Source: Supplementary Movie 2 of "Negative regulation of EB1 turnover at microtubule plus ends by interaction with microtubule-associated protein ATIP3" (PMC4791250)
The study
The authors use biochemistry, fixed-cell staining and live imaging of cultured human cells to ask how ATIP3, the product of the candidate tumour suppressor gene MTUS1, relates to end-binding (EB) proteins and to microtubule dynamics.

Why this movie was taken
It is an enlarged, denoised zone at the cell periphery, imaged as for Supplementary Movie 1. SV-MRC5 human lung fibroblasts, which have undetectable ATIP3 of their own, were co-transfected for 24 h with mCherry-ATIP3 (red) and EB3-GFP (green). EB proteins are used as markers of growing microtubule plus ends. Single merged two-colour panel. Spinning disk confocal, 60X lens, stream mode with 500 ms exposure; 100 images. No clock is printed and the exact interval between two-colour frames is not stated. No scale bar; the zone is stated as 1900 µm², so the field is roughly 49 by 39 µm.

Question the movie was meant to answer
Where is ATIP3 located in living cells relative to EB3, and how does each signal behave over time?

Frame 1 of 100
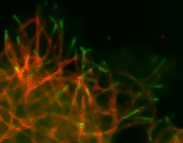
The edge of this fibroblast is filled with microtubules, hollow tubulin polymers whose plus ends mostly face outward and alternate between growth and shrinkage. EB3 binds the freshly added, GTP-like tubulin at a growing end and leaves as that lattice matures, so EB3-GFP should form a comet that exists only while the end grows. ATIP3 is a microtubule-associated protein. These cells have no detectable ATIP3 of their own, so mCherry-ATIP3 shows where the reintroduced protein sits, and the movie can test whether it travels with growing ends or stays on the polymer behind them.

At the start, the two proteins occupy largely different parts of the microtubule. ATIP3 decorates long, curved, branching-looking tracks, probably single microtubules and bundles that cross or run together. EB3 forms short streaks of a few micrometres, many at the outer ends of ATIP3-lined tracks or just beyond them, toward the cell margin. This suggests many ends here are growing, though one frame cannot show movement. Some streaks have little ATIP3, as expected if it is sparse on the newest lattice. Mixed signal in the thicker interior could be true co-binding or just overlapping microtubules. Both proteins are overexpressed, which may exaggerate bundling and comet length.

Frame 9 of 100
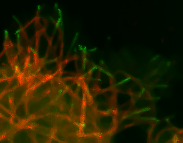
Several microtubules are lengthening toward the cell margin, which supports reading the EB3 streaks as growth comets. On the right side of the network, two EB3 tips move outward along straight paths, one by roughly 3 µm and the other by about 2 µm, as expected if EB3 keeps binding newly added tubulin and leaving the older lattice behind. Without a stated interval, this gives no reliable growth rate.

Growth is uneven: one comet at the left margin hardly advances, and the streak nearby dims in place, perhaps because its end has paused and its EB3-binding cap is maturing away, or because it left focus.

ATIP3 does not travel as matching comets. It remains along the polymer, and the leading EB3 segments still carry little of it. The ATIP3-lined tracks are not rigid, though: in the interior, a separate strand comes to form one long track with the junction above it. Microtubules bending or being pushed together could explain this, as could ATIP3 binding along new polymer.

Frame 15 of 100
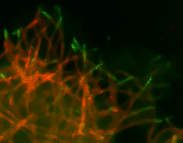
Growing ends continue to advance, and ATIP3 now appears on polymer that EB3 has just left. Near the right margin, one EB3 comet moves outward by roughly 3-4 µm, with a clearer ATIP3-lined track behind it. A neighbouring microtubule first carries a long EB3 streak, but EB3 then fades along its inner part as that section takes on more ATIP3 signal. ATIP3 probably binds the maturing lattice after EB3 dissociates, although bending that brings an ATIP3-coated microtubule alongside could look similar.

Not all growth points straight at the margin. Near the uppermost protrusion, a comet leaves one track and runs obliquely toward the tip, while EB3 already at that tip dims. The left-margin comet still barely advances. At the central edge, an outward-pointing streak fades in place while a comet beside it grows along the margin toward the protrusion by about 3 µm, crossing the fading one, and a second, shorter comet starts to follow. The cluster changes direction because new ends are growing there on a new heading. Interior ATIP3 tracks also shift and converge, as a flexible network under force would.

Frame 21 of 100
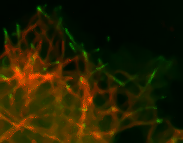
Growth continues, but several ends now stall or lose their caps, so neighbouring microtubules are in different phases of dynamic instability. At the central edge, the leading EB3 streak lengthens and its tip advances roughly 3 µm farther along the margin. The steep comet on the right gains about 2.5 µm, while another grows sideways across the network.

At the uppermost protrusion, a comet reaches the tip and contracts to a spot, probably as growth slows against the edge while EB3 keeps leaving older lattice. Two EB3 streaks on the right fade almost in place. Paused or shrinking ends, or focus loss, could explain this. ATIP3 strengthens along the inner few micrometres of the lower one, but not along its outer part or on the other streak, so its replacement of EB3 is patchy even within one microtubule.

Small EB3 patches lie over ATIP3-rich interior tracks. One, on the thick ATIP3-lined column, begins to creep sideways by somewhat less than 1 µm, so it probably marks an end growing out of a bundle; the others barely move. Overlap in projection cannot establish co-binding. ATIP3 itself remains lattice-bound and does not form travelling comets.

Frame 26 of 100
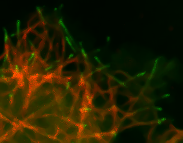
Growth now shifts between microtubules: some ends are still adding tubulin while others reach the margin and stop. Along the central edge, two neighbouring EB3 streaks advance roughly 2-2.5 µm nearly in parallel and stay long, as expected if tubulin is added faster than the EB3-binding lattice matures. The steep comet on the right gains over 2 µm, then its tip holds still and EB3 dims, probably because growth paused as the end met the cell edge. Beside it, a new comet emerges beyond an ATIP3-lined arch, suggesting renewed growth or an end entering focus. Three ends at the right margin creep outward by about 1-2 µm.

ATIP3 stays behind these moving tips and again forms no comets. Tubulin is not labelled here, but in other human cells ATIP3 colocalises with alpha-tubulin and gathers microtubules into bundles when strongly expressed (PMC2749209). The closed meshes and three-way junctions are therefore most likely microtubules and bundles that cross or run together too closely to be told apart.

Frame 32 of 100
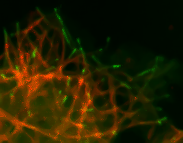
Growth continues at the cell margin while the interior network is remodelled. The paired comets at the central edge advance another 2.5-3 µm outward. On the right, the comet that emerged beyond the ATIP3-lined arch grows by 2.5-3 µm until its tip nears the steep microtubule that stalled earlier. A sideways comet running just outside the arch also gains about 3 µm. Two ends at the right margin instead dim without advancing, consistent with paused ends losing their caps, or leaving focus.

Deeper in the cell, two long, faint ATIP3-decorated strands break up and largely vanish, possibly through depolymerisation, ATIP3 release or movement out of focus. The EB3 patch on the ATIP3-rich column keeps creeping sideways by about 1 µm, so an end is growing slowly out of that bundle. Nearby, an EB3 spot appears, brightens and elongates to roughly 2 µm, but hardly travels, and several other interior patches stay nearly fixed; slow growth, growth out of the focal plane or EB3 held on bundles are all possible. ATIP3 still trails the advancing tips without forming comets.

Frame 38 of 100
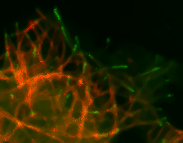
Microtubule growth continues, mostly more slowly than before, while older ends reach the margin and stop. On the right, the sideways comet outside the arch advances about 2 µm and lengthens to roughly 4 µm, and two others gain 1-1.5 µm. At the central edge the leading tip barely moves although its EB3 streak brightens, probably stalled against the margin. At the left margin one EB3-marked tip dims and draws back about 1 µm, consistent with cap loss and shrinkage, or bending.

In the uppermost left protrusion EB3 fades at the tip, and ATIP3 now lines the strand almost to its end, supporting ATIP3 binding to older lattice there. Yet several right-hand comets trail only faint EB3 with little ATIP3, so ATIP3 loading is slow or selective.

Deeper in the cell, the EB3-marked end that began on the ATIP3-rich column has grown clear of it, gaining another 1-1.5 µm. A broad ATIP3-rich area resolves into an arched band as gaps open, probably as crowded microtubules bundle or slide together. One slow EB3 end creeps into an ATIP3-poor gap, so ATIP3-rich material is not what holds EB3 there.

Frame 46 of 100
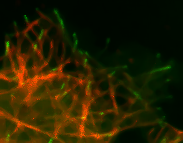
Microtubule growth now moves to new ends as some older comets run out. At the right margin, one EB3 tip advances about 3 µm while its rear shortens. The sideways comet outside the arch instead stops and loses most of its EB3 in place, so its growth has probably paused. A third, closer to the interior, gains about 2.5 µm but dims.

At the left margin, a compact comet advances roughly 3 µm along an ATIP3-lined strand, and two more EB3 streaks appear in that protrusion and move outward by about 1 µm. This suggests existing tracks guide new or rescued growth, though ends could also be entering focus.

Beside the ATIP3-rich column, the slow sideways end dims and then brightens again a little farther along the same line, so it probably slowed and resumed. ATIP3 strengthens briefly where its EB3 had been, then falls back, so this is not lasting loading. ATIP3 still forms no comets.

The arch bordering the central gap breaks, and a loop to its right opens, leaving apparent free ends. Microtubule shortening, ATIP3 release or focus loss could each explain this.

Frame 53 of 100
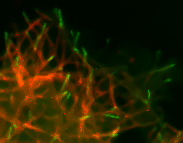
Several deeper microtubule ends now grow strongly while ends at the margin keep cycling through growth and pause. Near the central ATIP3-rich junctions, one EB3 patch becomes an outward comet about 4 µm long, its tip advancing roughly 2.5 µm. The sideways end that had crept off the ATIP3-rich column speeds up severalfold, gaining about 4 µm beside an ATIP3-lined strand. It has been growing along one line since it left the column, so ATIP3-rich bundles can contain slow but genuine growing ends.

Outward growth also continues: the left-margin comet and a central-edge tip each gain about 2.5 µm. Next to the latter, one streak resolves into two diverging ends. On the right, an oblique comet fades and a steep one appears beyond it, probably a different microtubule.

ATIP3 still does not travel with these ends. Overlap at the outward interior comet's tip probably comes from crossing an ATIP3-rich strand. The lower-left ATIP3 strand thins and fragments without an EB3 comet on its receding end, compatible with depolymerisation, ATIP3 release or focus loss.

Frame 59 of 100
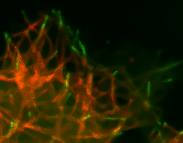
Plus ends keep growing, while ATIP3-lined strands beside them shorten and rearrange. The upper-left protrusion comet advances about 2 µm along a strand that already carried ATIP3; ATIP3 there does not increase as EB3 leaves, so this end is growing along existing polymer. At the central edge, one tip gains roughly 2.5 µm while its neighbour stalls and dims. On the right, the steep comet and the sideways one each advance about 2 µm, the latter fading as it lengthens. The outward interior comet has stopped, so its growth was a short burst.

No EB3 comet accompanies the ATIP3 changes. The right-hand mesh opens: long strands draw back by up to about 5 µm, two of them with a compact ATIP3 spot at the receding end, as a bent patch of ATIP3 thickens at the junction beside them. Loss of polymer from uncapped ends fits this well; focus loss would not explain an end that steps back progressively. The interior bundle also spreads, probably as its microtubules splay into short strands too crowded to separate clearly.

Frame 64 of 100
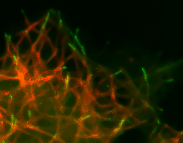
Plus-end growth continues at uneven rates. The steep microtubule on the right grows fastest: its EB3 tip advances about 4 µm, bending slightly, while EB3 thins behind it. Two central-edge tips gain about 1.5-2 µm, and the upper-left protrusion comet slows as it nears the margin. A small EB3 spot emerges from an ATIP3-lined arm beside the interior bundle and moves sideways about 1 µm, probably renewed growth or an end entering focus.

On a strand just above that arm, EB3 fades and ATIP3 takes its place with little sideways shift, which fits ATIP3 loading onto older lattice. The same line carried similar ATIP3 ten frames earlier, though, so a coated neighbour moving back is also possible. The sideways comet also loses EB3, with little ATIP3 gain.

The spread interior bundle abruptly condenses into a narrow cable, so its microtubules had splayed only briefly. Near the lower cell edge, an ATIP3 strand extends roughly 1.5-2 µm without EB3 at its tip. Microtubules sliding or bundling fit both changes better than plus-end growth; focus shifts remain possible.

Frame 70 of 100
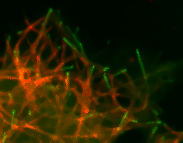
Microtubule growth picks up again, both at the margin and inside the mesh. The steep microtubule on the right is still the fastest: its EB3 tip advances steadily by about 5 µm and its rear also moves forward, so tubulin addition and lattice maturation are both progressing along it. In a mesh gap, a small EB3 spot becomes a comet about 4 µm long, its tip advancing roughly 3.5 µm between ATIP3 strands. Another comet emerges from a nearby ATIP3-rich column. Both could be rescued or newly focused ends.

The sideways comet beside the interior bundle gains about 2 µm, confirming real growth there. Near the central edge, one tip advances while its neighbour dims in place.

ATIP3 still forms no comets. A curved ATIP3 strand now nearly meets the old base of the steep microtubule, compatible with delayed loading or a strand moving in. Elsewhere, a gap opens in the brightest ATIP3 junction and the lower-edge strand that had extended withdraws. Bundles separating, sliding or shortening could explain both.

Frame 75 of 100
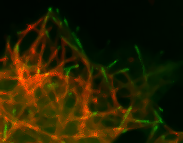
Growth passes from the steep microtubule on the right, whose tip slows to about 1 µm of advance as its EB3 thins, to several other ends. Beside the mesh-gap comet, a small EB3 patch stretches outward, then separates as its own comet, its tip advancing about 3 µm. Near the lower right, one comet runs about 3 µm toward the EB3 cluster there and another gains roughly 2 µm. The uppermost-protrusion comet contracts to a spot at the margin, so growth has probably stalled while its older lattice matures.

Along the central edge, a long EB3 streak fades nearly in place and ATIP3 begins to strengthen along the same line, again supporting delayed ATIP3 loading. The curved ATIP3 strand near the steep microtubule's base has instead broken up, so my suggestion of delayed loading there now looks weak. The brightest ATIP3 junction spreads into a broad wedge without a matching EB3 comet, probably as its bundles splay apart.

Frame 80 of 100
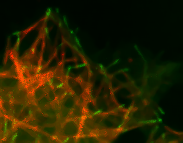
Growth now ends on some microtubules and starts on others. Below the ATIP3-rich wedge, a diffuse EB3 patch brightens, splits in two, and the parts separate by about 2.5 µm. Two plus ends probably emerged there on diverging paths, perhaps rising into focus, so a blurred interior patch can hide genuine growing ends. The comet that separated in the mesh gap gains about 2 µm and reaches the next ATIP3 strand, and a comet in the left protrusion runs about 3 µm along its edge. In the uppermost protrusion the EB3 spot lengthens again, perhaps as a second end arrives.

The steep microtubule has stopped: EB3 thins without tip advance, and little ATIP3 follows. Near the lower right, a fading EB3 streak is replaced along much of its length by ATIP3. Maturation alone therefore does not seem to ensure rapid ATIP3 loading.

The wedge's inner arm retracts by about 2 µm to a blunt end without a comet, compatible with microtubule shortening or sliding.

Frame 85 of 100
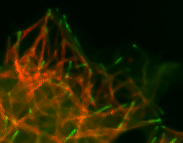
Several plus ends keep growing while others spend their EB3 caps. Beside the mesh junction, one comet lengthens and its tip advances about 3 µm; another near the lower cell edge gains a similar distance. The steeper of the two comets below the central edge gains roughly 2 µm as its sideways neighbour fades.

The clearest handover is at the right margin: a long EB3 streak shortens from its rear while its tip stays put, and ATIP3 extends about 2.5 µm along the same line. This fits a paused end whose maturing lattice loads ATIP3. The steep microtubule's EB3 instead shrinks to a tip spot without ATIP3 following, so loading remains selective.

In the interior, the EB3 patch that had split dims and a continuous ATIP3 strand now crosses its site, through loading or lateral movement. The ATIP3 wedge hollows and its inner edge sharpens into a cable while the nearby column thins, without matching comets. Bundle rearrangement or a focus shift could explain this.

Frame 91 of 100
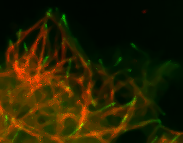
Microtubule growth continues deeper in the cell, while ends at the margin use up their EB3 caps. The comet near the lower cell edge advances about 2.5 µm and runs onto an ATIP3-rich column. Two comets on the right side of the mesh move roughly 2 µm along ATIP3-lined strands, one meeting a slower neighbour in a shared curve. Pre-existing tracks may guide these ends, although overlap does not show co-binding.

At the central edge, EB3 shortens from the rear while the tip stays put, as expected for a paused end. EB3 also dims at the right margin, but ATIP3 gains little further ground, so the handover there is incomplete. In the left protrusion, a new comet leaves the ATIP3-rich base and runs outward about 3 µm through a gap between strands, a fast plus end started by rescue, new growth or entry into focus.

ATIP3 still forms no comets. An interior strand breaks to a blunt end, while a nearby ATIP3 patch resolves into a rounded arch around a gap. Shortening or release could explain the break; a bent bundle best fits the arch.

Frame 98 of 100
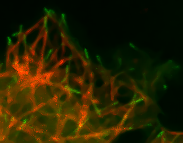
Plus ends are growing vigorously again just before the movie ends. Beside the brightest ATIP3 junction, an EB3 patch on ATIP3-rich material stretches steadily into a comet whose tip advances about 3 µm into open cytoplasm, so this patch did contain a growing end. Another comet emerges at the central edge and gains about 3 µm, and a third grows obliquely inward by roughly 2.5 µm, showing that not every end faces the margin. On the right, EB3 forks at the shared curve as one tip continues about 2 µm past its neighbour.

Other ends lose EB3 nearly in place without gaining ATIP3. At the right margin, the handover I called clearest does not last: the outer 2-3 µm of that strand disappears, consistent with shrinkage or focus loss, while small EB3 spots farther back may mark rescued ends.

ATIP3 still forms no comets. Its bright junction spreads into a star of radiating strands while a lower-left strand fragments, as bundles rearranging and microtubules shortening would produce.

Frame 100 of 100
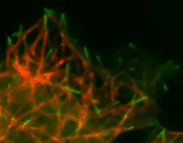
Plus ends are still adding tubulin as the movie ends, though this short interval allows only small steps. At the shared curve on the right, the leading EB3 tip gains another 1-1.5 µm along an ATIP3-lined strand. A deep interior EB3 patch stretches into a short comet and advances about 1 µm, and another spot brightens where ATIP3 strands meet, through rescue, slow growth or entry into focus. The comet that had run into open cytoplasm barely moves, so its growth has probably slowed.

ATIP3 does not follow these steps, and its star-shaped junction persists while its gaps sharpen slightly. Across the movie, EB3 marks transient growing ends, whereas ATIP3 stays on longer-lived structures behind or beside them and never forms comets. ATIP3 probably favours older lattice, loading patchily after EB3 leaves. Its meshes and broad patches are most likely crowded, crossing microtubules and bundles, though only a tubulin label could confirm it, and overlap cannot test whether the two proteins interact.

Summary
Microtubules at the fibroblast edge grow and pause independently, and the two labelled proteins mark different parts of this cycle. EB3 binds newly added tubulin and leaves as it matures, so a comet lasts only while its end grows. Timing is given by frame because the interval is unknown.

Comets moved toward the margin from frames 1-26, and several then stalled and lost EB3. Deeper growth also began early: one end left an ATIP3-rich column at about frame 16 and grew about 11 µm by frame 57. The longest run crossed the right-hand mesh slowly, about 15 µm in frames 4-64. The fastest was the steep right-hand microtubule, about 9 µm in frames 59-71, which stopped near frame 75. New ends were still growing at frames 98-100.

ATIP3 remained on longer-lived tracks behind or beside these ends. It sometimes strengthened where EB3 had faded (frames 32-38, 75-85), probably by loading onto older lattice. The ATIP3 network kept rearranging, with gaps opening, strands receding and a star-shaped junction forming by frame 98.

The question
ATIP3 lies along tracks that are most likely microtubule lattice, whereas EB3 occupies growing ends, often just beyond ATIP3-rich polymer. Across eleven comets, ATIP3 fell toward the growing tip and had no peak of its own. EB3 signals move, shorten and disappear as growth proceeds or pauses; ATIP3 persists, shifts and sometimes fills in behind EB3.

The movie answers the question partly. The difference in behaviour is clear throughout. Lattice binding is inferred, because tubulin is unlabelled, but other work places ATIP3 all along the lattice (PMC8147298, PMC2749209). Overlap (frames 59 and 100) could be co-binding, crossing microtubules or a comet on an older track. With no ATIP3-negative control, the movie cannot show interaction or an effect on growth.

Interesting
1. ATIP3 loading after EB3 loss is patchy: apparent in frames 32-38 and 80-85, but nearly absent on the steep microtubule. ATIP3 may prefer certain lattice ages, tubulin modifications or bundles. Moderately sure of the pattern, unsure of the cause. Test with tubulin-labelled kymographs and staining for acetylated or detyrosinated tubulin.

2. Some ATIP3 strands recede with a compact ATIP3 spot at the end and no EB3 (frames 53-59). In the same study's GFP-ATIP3 recording, filament ends also draw back carrying a bright spot. ATIP3 may collect at shortening ends. Low to moderate confidence, since end polarity is unknown. Test with ATIP3, tubulin and EB3 imaged together.

3. Growth was fastest where ATIP3 was sparse, and the end leaving the ATIP3-rich column rose from about 0.2 to 0.6 µm per frame in the gap beyond. Across 16 growth segments the trend was weak (rank correlation -0.46, p = 0.08). ATIP3 is reported to reduce plus-end dynamics without binding there (PMC8147298), but position in the cell could explain this too. Very unsure. Test with ATIP3-negative cells and timed acquisition.

